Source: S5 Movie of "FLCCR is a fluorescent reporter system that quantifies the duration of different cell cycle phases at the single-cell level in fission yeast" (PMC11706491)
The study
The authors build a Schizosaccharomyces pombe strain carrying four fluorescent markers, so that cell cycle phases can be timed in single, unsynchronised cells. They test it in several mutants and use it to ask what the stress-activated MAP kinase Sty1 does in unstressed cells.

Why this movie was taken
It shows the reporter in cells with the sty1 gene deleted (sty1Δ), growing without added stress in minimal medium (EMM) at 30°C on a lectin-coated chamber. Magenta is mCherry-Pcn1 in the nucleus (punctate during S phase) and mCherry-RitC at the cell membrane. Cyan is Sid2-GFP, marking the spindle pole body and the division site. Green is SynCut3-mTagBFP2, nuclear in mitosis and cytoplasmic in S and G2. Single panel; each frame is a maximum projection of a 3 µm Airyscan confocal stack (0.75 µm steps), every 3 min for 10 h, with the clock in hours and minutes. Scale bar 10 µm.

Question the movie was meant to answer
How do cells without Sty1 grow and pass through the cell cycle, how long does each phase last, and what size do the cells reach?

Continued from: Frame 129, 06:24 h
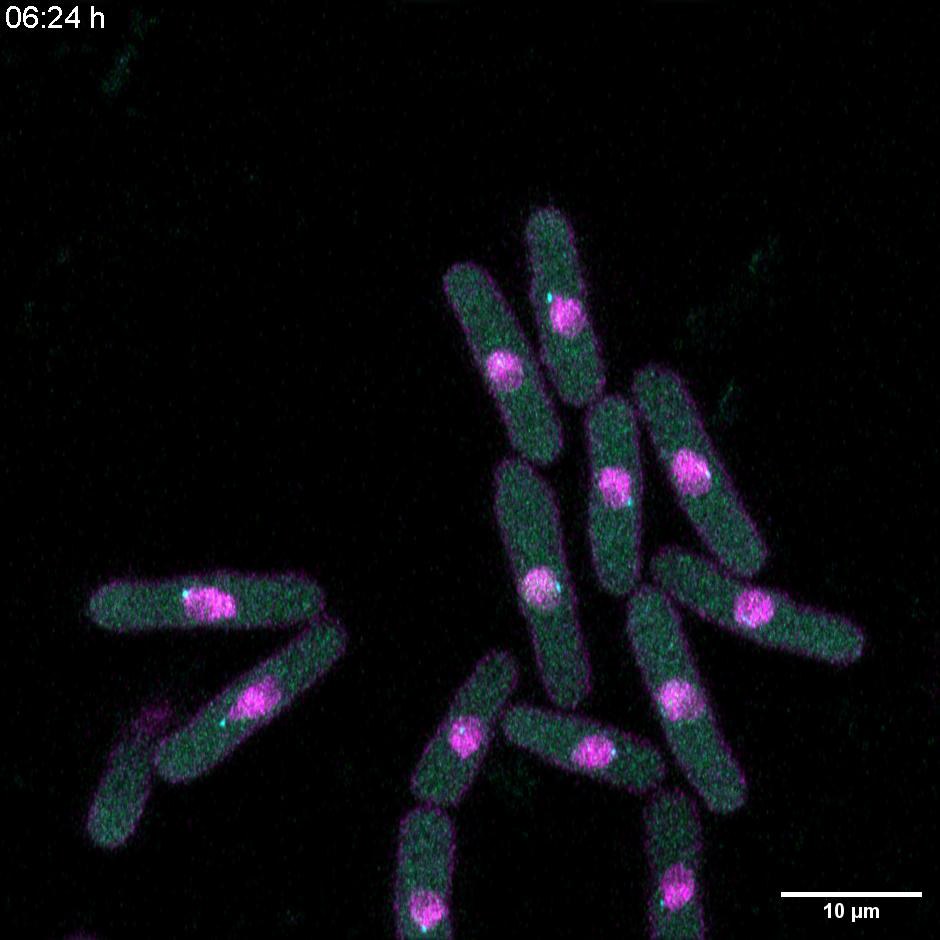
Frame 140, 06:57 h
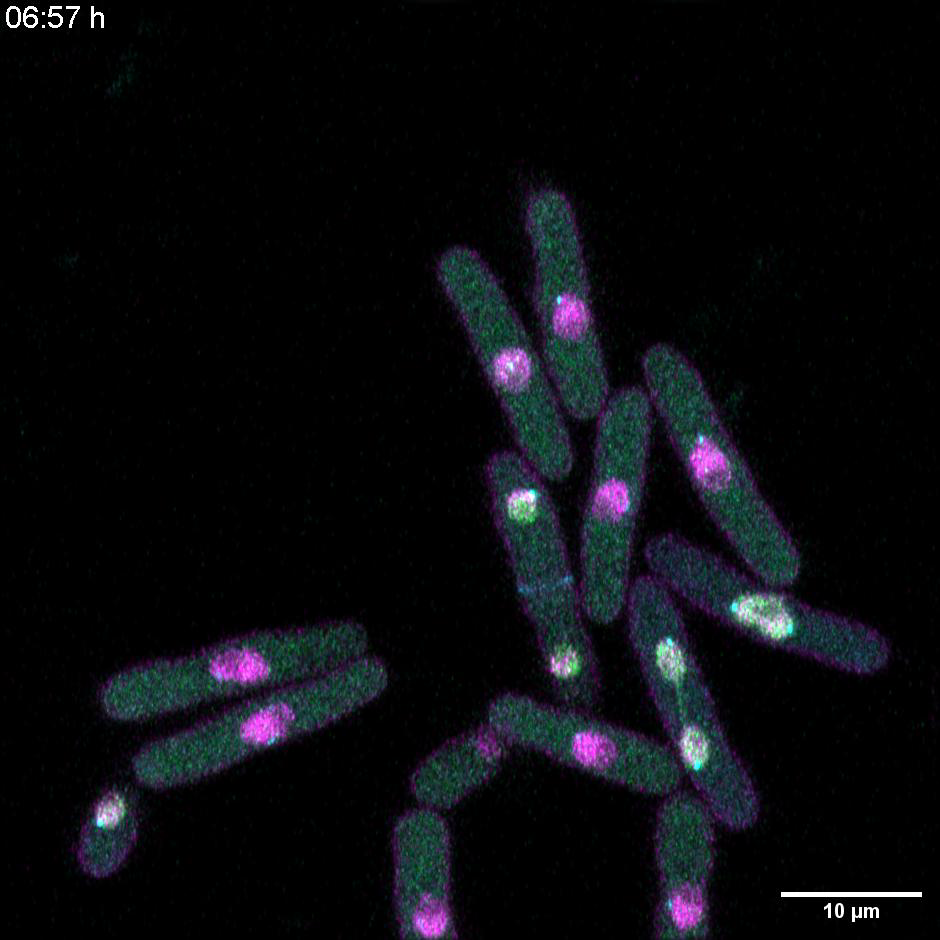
Cdk1 activity is rising again across the colony: three clearly imaged cells enter mitosis at staggered times. The central cell imports SynCut3 between 06:30 and 06:36, stretches its nucleus by 06:45 and has two separate nuclei by 06:51. Sid2-GFP now lines its division site while SynCut3 returns to the cytoplasm, as expected when Cdk1 shuts off and septation signalling begins. Its lower-right neighbour follows about 10 minutes later and is in anaphase, its two nuclear masses joined by a thin bridge; the cell to the right imported SynCut3 by 06:51 and its spindle is elongating. A tilted cell at lower left also has nuclear SynCut3.

The three enter at only about 18–19 µm, while others at 19–20 µm remain in G2 after adding 2–3 µm. Length alone therefore does not set entry here. These divisions are also shorter than the first generation's 23–28 µm, perhaps because that generation began unusually long. Pcn1 stays nuclear throughout, so the earlier leakage is not repeated.

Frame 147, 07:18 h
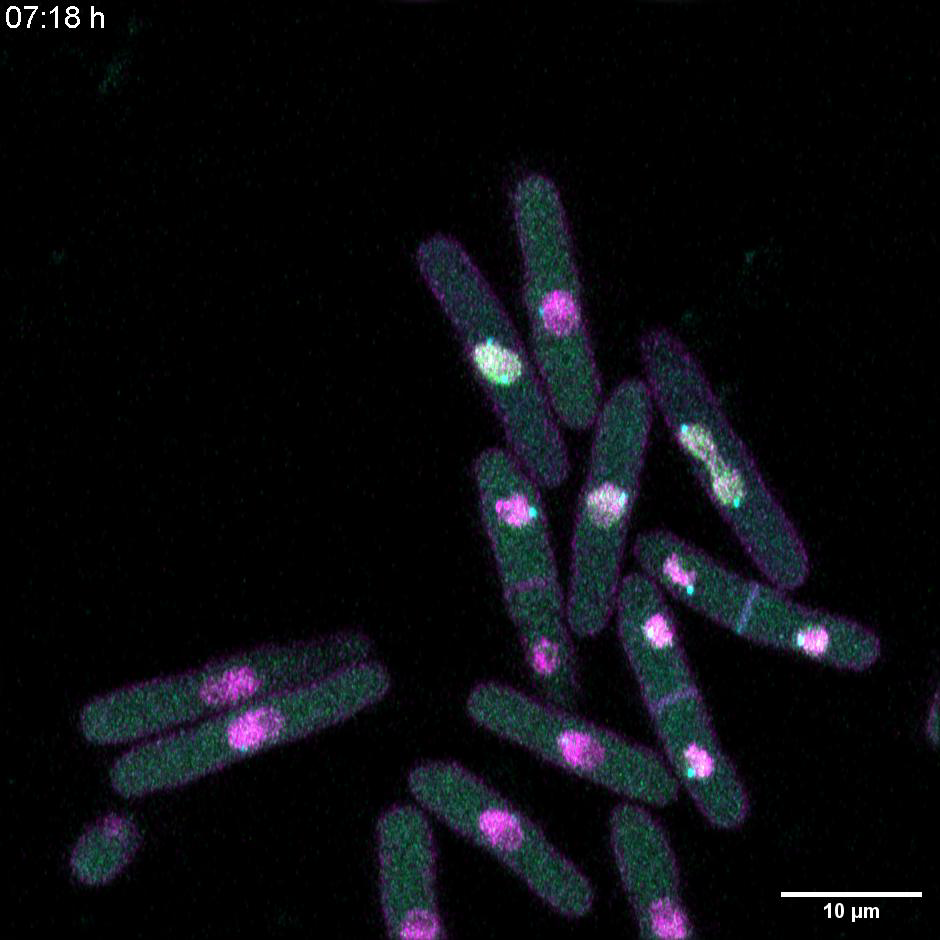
Two overlapping waves of division run through the colony. The three cells already in mitosis have switched Cdk1 off: SynCut3 has left their nuclei, and RitC-marked membrane spans each middle. The right-hand cell went from stretched nucleus to septum with cytoplasmic SynCut3 in about 20 minutes. In the central cell Sid2 faded from the septum while RitC remained, consistent with ring closure, and stayed bright at its upper pole body. In the other two, several pole bodies swung from the tip-facing to the septum-facing side of the nucleus, probably pulled by post-anaphase microtubules. Clumpy Pcn1 again suggests S phase.

Cdk1 is now rising in the next cells. The upper-right cell imported SynCut3 by 07:12 and is in early anaphase at about 21 µm; the upper-left followed by 07:15 at about 20 µm. Their neighbour is just importing at about 18 µm, whereas the left-hand pair remains in G2 at about 21 µm, reinforcing variable entry size. A tilted G2 cell of about 16–17 µm lay flat by 07:15.

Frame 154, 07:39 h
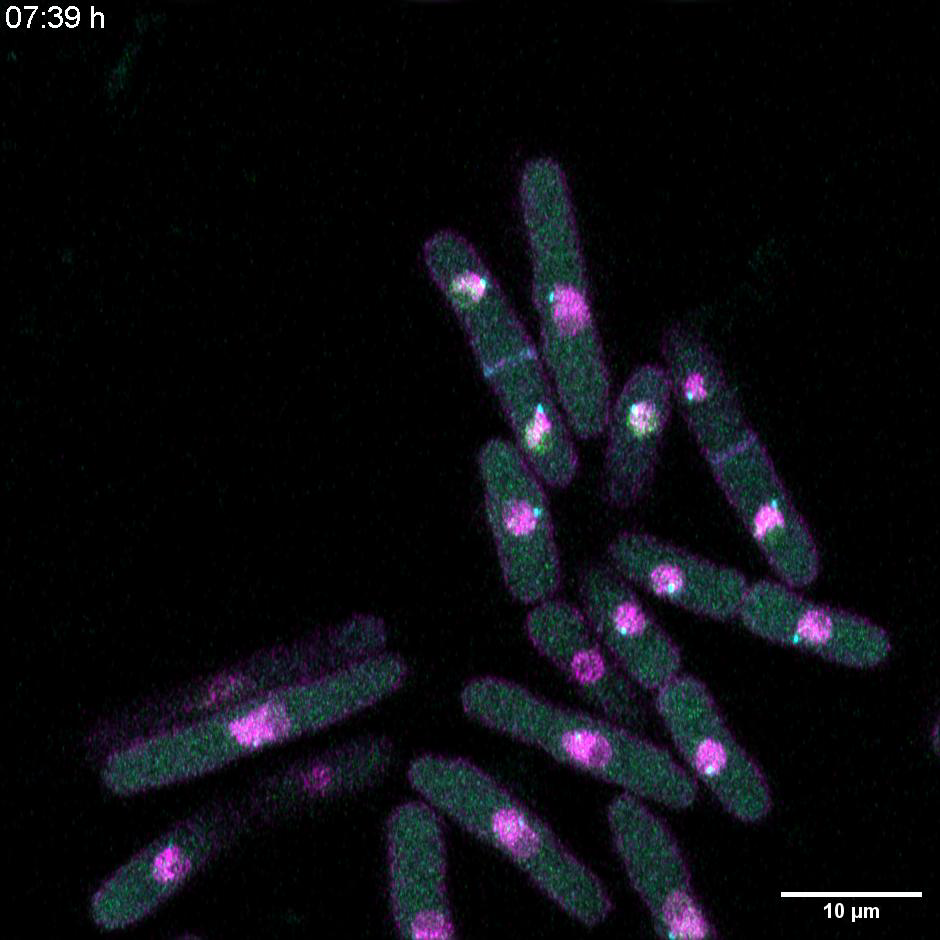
Mitotic exit and cell separation now dominate. The upper-right cell finished nuclear division by 07:21, gathered Sid2 at its division site by 07:24 and spanned it with membrane by 07:30. SynCut3 had largely left its nuclei by 07:33, about 20 minutes after import. The upper-left cell followed, and a SynCut3 remnant still lingers in its nuclei. In both, pole bodies again swung toward the septum, supporting post-anaphase repositioning. Their neighbour reached at least mitosis but then tilted, so it has not shrunk.

The earlier septa were cut in sequence: the central pair parted around 07:24, the lower-right by about 07:36 and the right-hand pair is hinging now. Flat daughters are about 10–12 µm, with Pcn1 becoming smoother as S phase probably ends.

One left-hand cell imported SynCut3 by about 07:30–07:33 at roughly 21 µm. Its later dimming includes the membrane, so tilting explains it better than nuclear leakage. Its neighbour remains in G2 at nearly 23 µm, while shorter G2 cells added about 1.5 µm.

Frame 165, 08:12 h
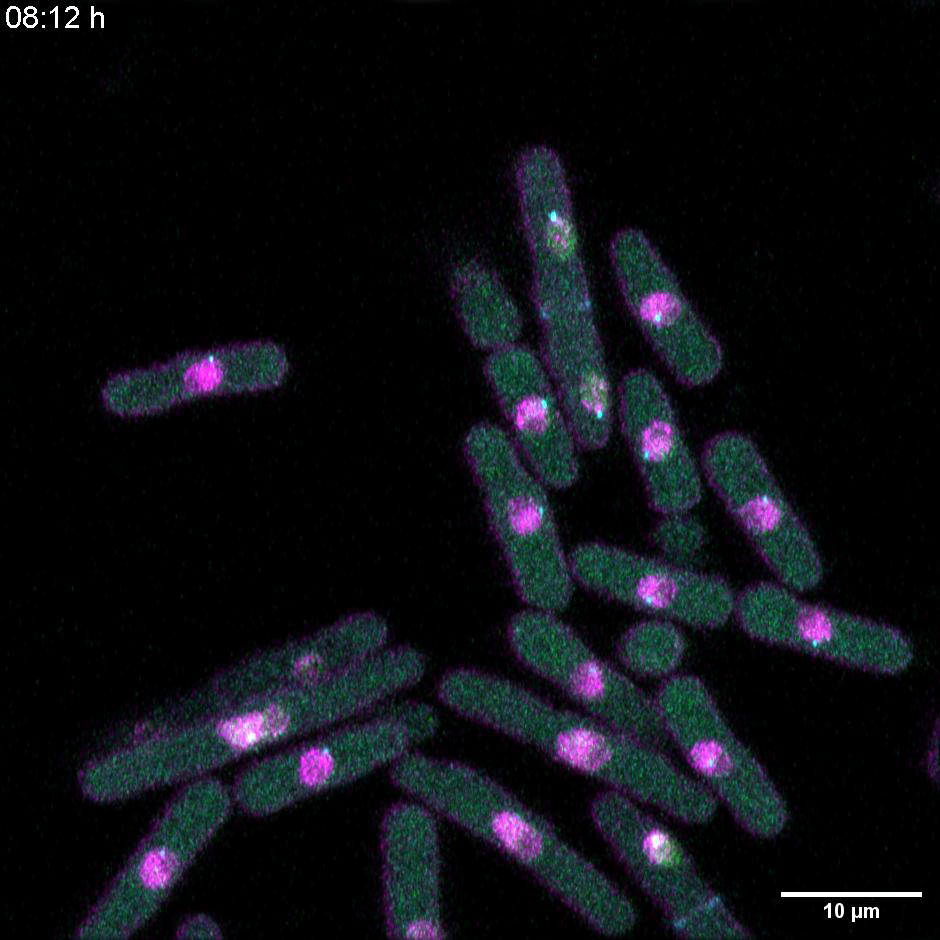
Cdk1 has driven the long uppermost cell into mitosis, and its nucleus loses much of its Pcn1. SynCut3 entered by 07:51 at about 21 µm. From 07:54 to 08:00 nuclear Pcn1 fell by about half while the cytoplasm grew richer in mCherry, and both daughter nuclei remain dim. Membrane and pole bodies stay sharp, so tilting is an unlikely cause. SynCut3 also declined from its peak, though it stayed more enriched than Pcn1, so a partial envelope leak is plausible but unproven. Chromosome separation was not blocked: pole bodies are about 14 µm apart and Sid2 marks the division site.

The left-hand cell that tilted after importing SynCut3 did complete mitosis: faint nuclei lay toward both ends by 07:45 and a division-site line crossed its middle by 08:00. The lower-right cell went from filling its nucleus with SynCut3 at about 07:48 to a septum in about 25 minutes. The three older septated pairs in the upper colony have separated, confirming that the tilted neighbour completed division.

Two G2 cells each added nearly 3 µm, reaching 21–22 µm. The other left-hand cell, now about 26 µm, is just importing SynCut3, supporting a delay in G2. The isolated cell probably drifted in.

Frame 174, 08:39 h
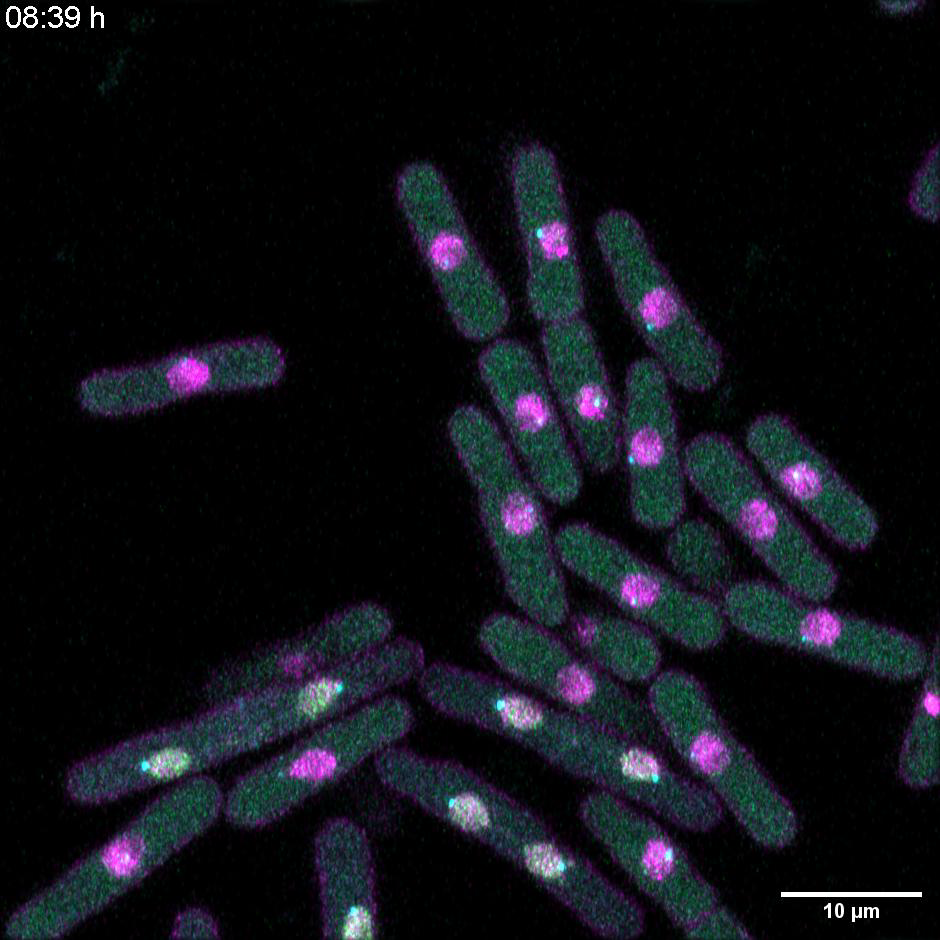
Cdk1 has now driven three delayed G2 cells through anaphase, while the uppermost cell has finished dividing. The left-hand cell, about 26–27 µm long, had SynCut3 in its nucleus by 08:18 and two nuclei by 08:30; its pole bodies are now about 15 µm apart. The two cells of about 22 µm imported SynCut3 together around 08:18–08:21 and separated their nuclei by about 08:36. Lengths at entry still differ, yet import to divided nuclei takes a similar 15–18 minutes, which again places the variation before mitosis.

The uppermost cell's nuclei refilled with Pcn1 by 08:18. It then built a septum, and its daughters of 11–13 µm parted around 08:36–08:39, so the Pcn1 loss was transient. The left-hand cell lost about a third of its nuclear Pcn1 in one step between 08:15 and 08:18, before its nucleus divided, and its cytoplasm gained mCherry, so Pcn1 moved out rather than being degraded. SynCut3 kept rising in that nucleus, but this does not exclude a small leak, because Cdk1-driven import was still under way. The two 22 µm cells keep both markers, so the loss is not a general feature of mitosis.

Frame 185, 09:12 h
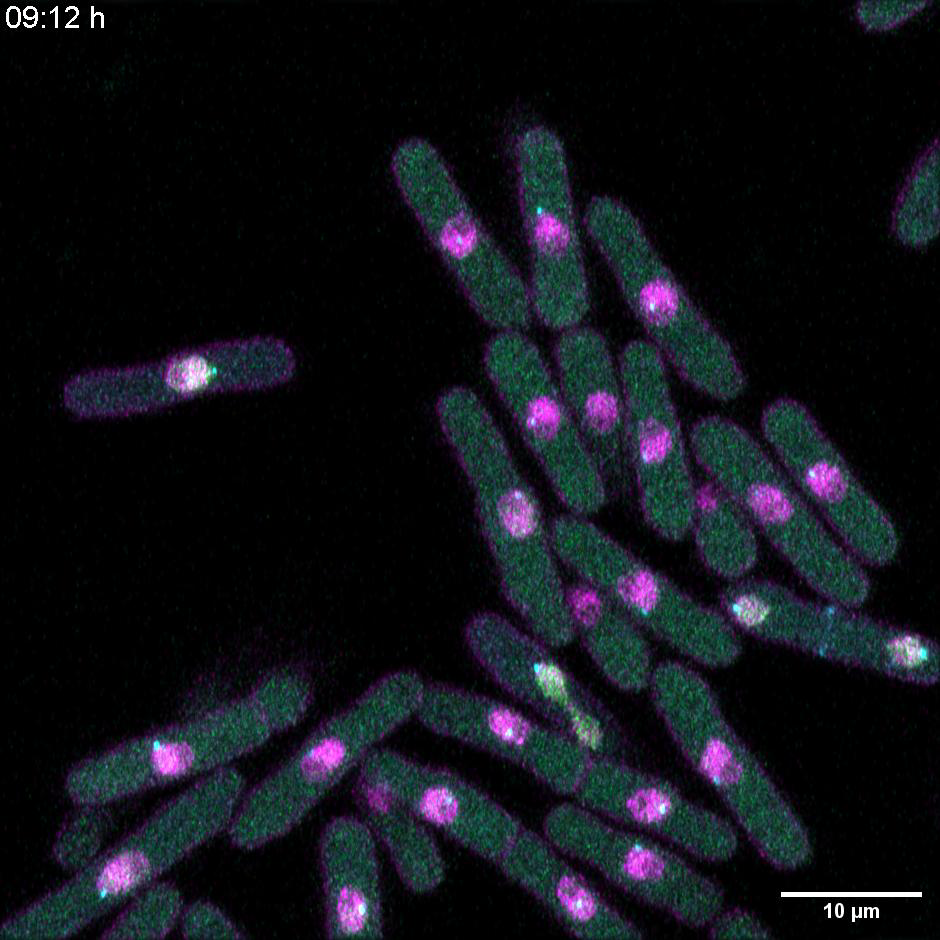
The three late dividers have now shut off Cdk1 and finished septation as a new group enters mitosis. SynCut3 had largely left their nuclei by about 08:51. RitC-marked membrane spanned the left-hand cell by 08:45 and the two 22 µm cells by 08:51–08:54, and several pole bodies again swung toward the septum. Pcn1 refilled the left-hand cell's nuclei by about 08:45, so this loss was also transient. One of its daughters tilted from view between 09:06 and 09:12, probably as separation began.

The right-hand cell imported SynCut3 by 08:51–08:54, divided its nucleus by 09:06 and now carries Sid2 at its division site. It entered at only about 16–17 µm, within the 14–18 µm at which cells divide in this study's wild-type movie. The isolated cell has just followed at about 16–17 µm, while a 21 µm cell is only beginning import, so long size is not obligatory without Sty1.

The tilted central cell is in anaphase, its nuclear masses joined by a bridge. Its Pcn1 dims by about a fifth as the nucleus stretches and the cytoplasm does not brighten, which is the modest change seen in ordinary mitoses rather than another leak.

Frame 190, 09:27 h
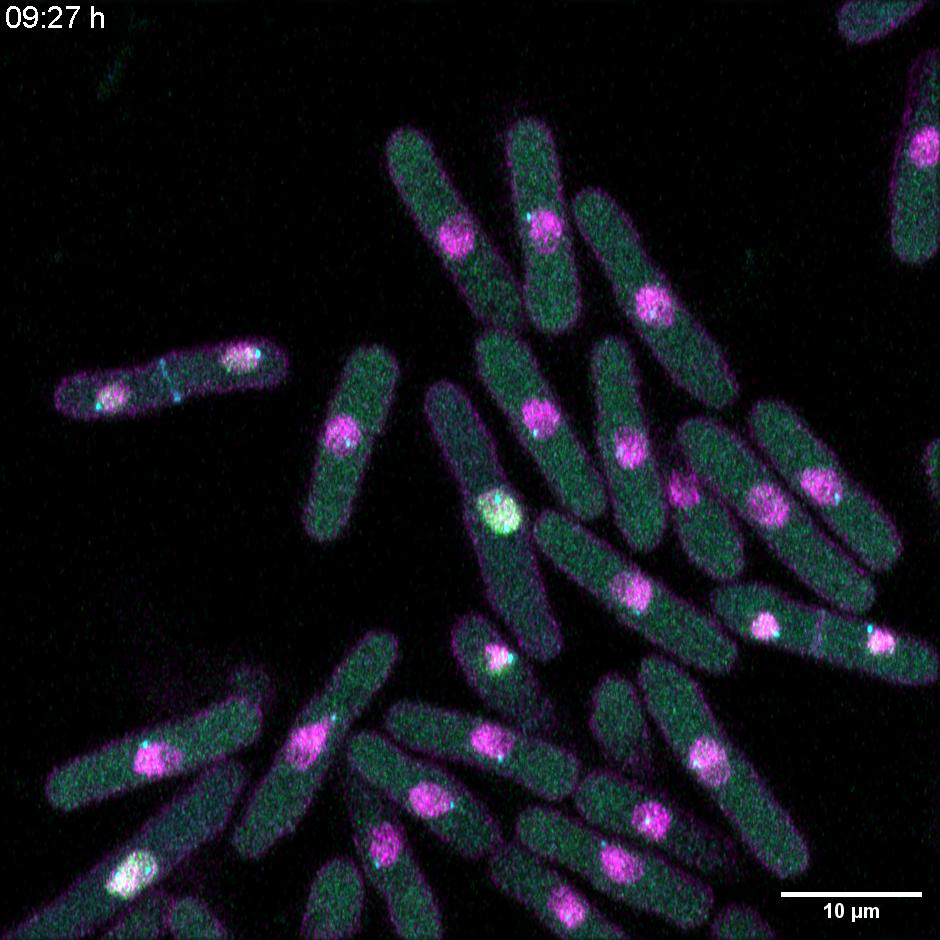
Cdk1 activity is rising and falling in staggered cells. The isolated cell, about 16–17 µm long, elongated its nucleus by 09:18, had two nuclei by 09:21–09:24 and now has Sid2 at its division site, so a cell of wild-type size completes mitosis as briskly as longer ones. The right-hand cell exported SynCut3 by about 09:24, closed RitC-marked membrane across its middle, and its pole bodies again moved septum-side.

The long central cell, about 21–22 µm, and the one at lower left now strongly concentrate SynCut3. In the central cell import stayed weak until about 09:18, then rose sharply over the next nine minutes, as expected once Cdk1 activation becomes switch-like. Its Pcn1 stays nuclear: the signal falls by less than a tenth and the cytoplasm does not gain mCherry, so the nucleus is turning SynCut3-rich rather than Pcn1-poor.

The tilted cell's visible nucleus compacted, with Pcn1 bright beside its pole body by 09:24 while SynCut3 lingered opposite, as other nuclei do at mitotic exit.

Both 22 µm cells' daughter pairs parted around 09:18–09:27, about 30 minutes after SynCut3 export. The flat G2 cell appearing at 09:27 probably detached from the colony.

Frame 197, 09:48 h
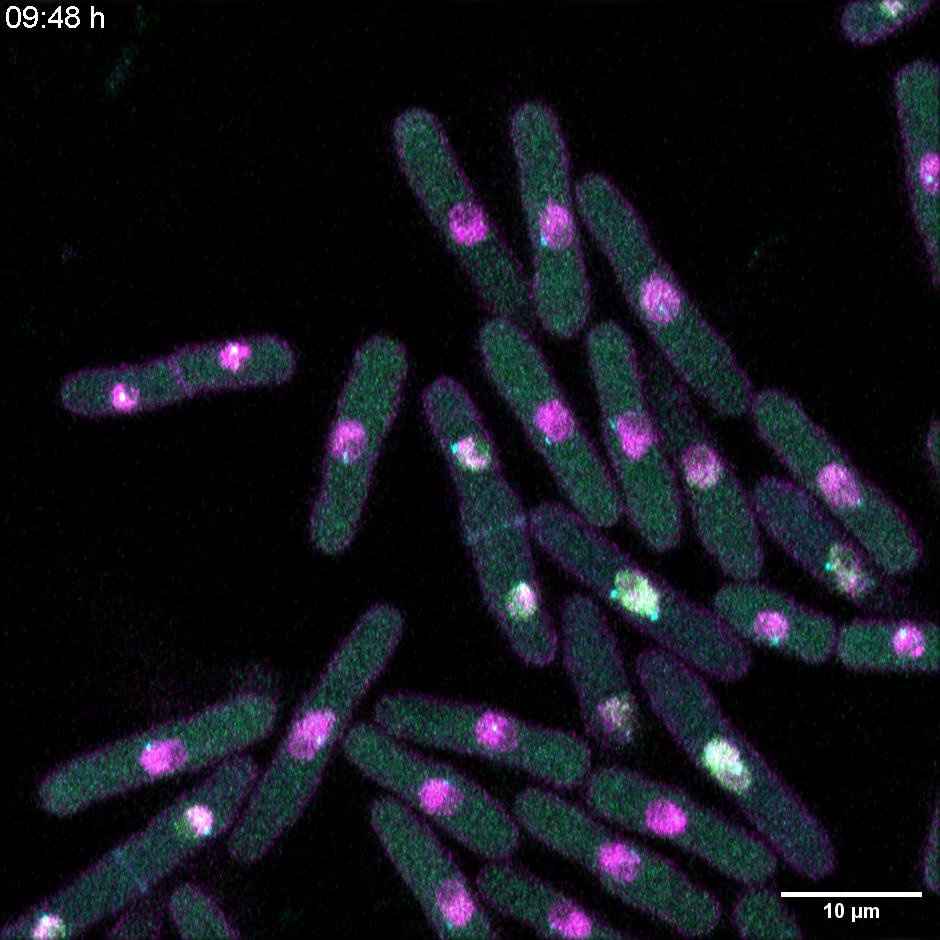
Cdk1 is switching off in one group of cells as it rises in the next. The central 21–22 µm cell and the lower-left one elongated their nuclei at about 09:33 and divided them by 09:36–09:42. Both now show Sid2 at the division site, and membrane spans the central cell. Its daughter nuclei held slightly less Pcn1 after division, as in other mitoses here, and are brightening as they compact while some SynCut3 lingers.

Two cells of about 19 and 21 µm imported SynCut3 between 09:36 and 09:42. The 19 µm cell has a short spindle, its pole bodies 3–4 µm apart, and keeps most of its Pcn1 in the nucleus even though strong SynCut3 now dominates the signal. Two tilted cells also have nuclear SynCut3, while a roughly 20 µm neighbour stays in G2. G2 cells added about 1–1.5 µm.

The isolated cell lost SynCut3 and most Sid2 from the septum by about 09:42, leaving RitC membrane, as expected once the ring closes. The right-hand pair separated by 09:39–09:42, under 20 minutes after SynCut3 export and sooner than other pairs.

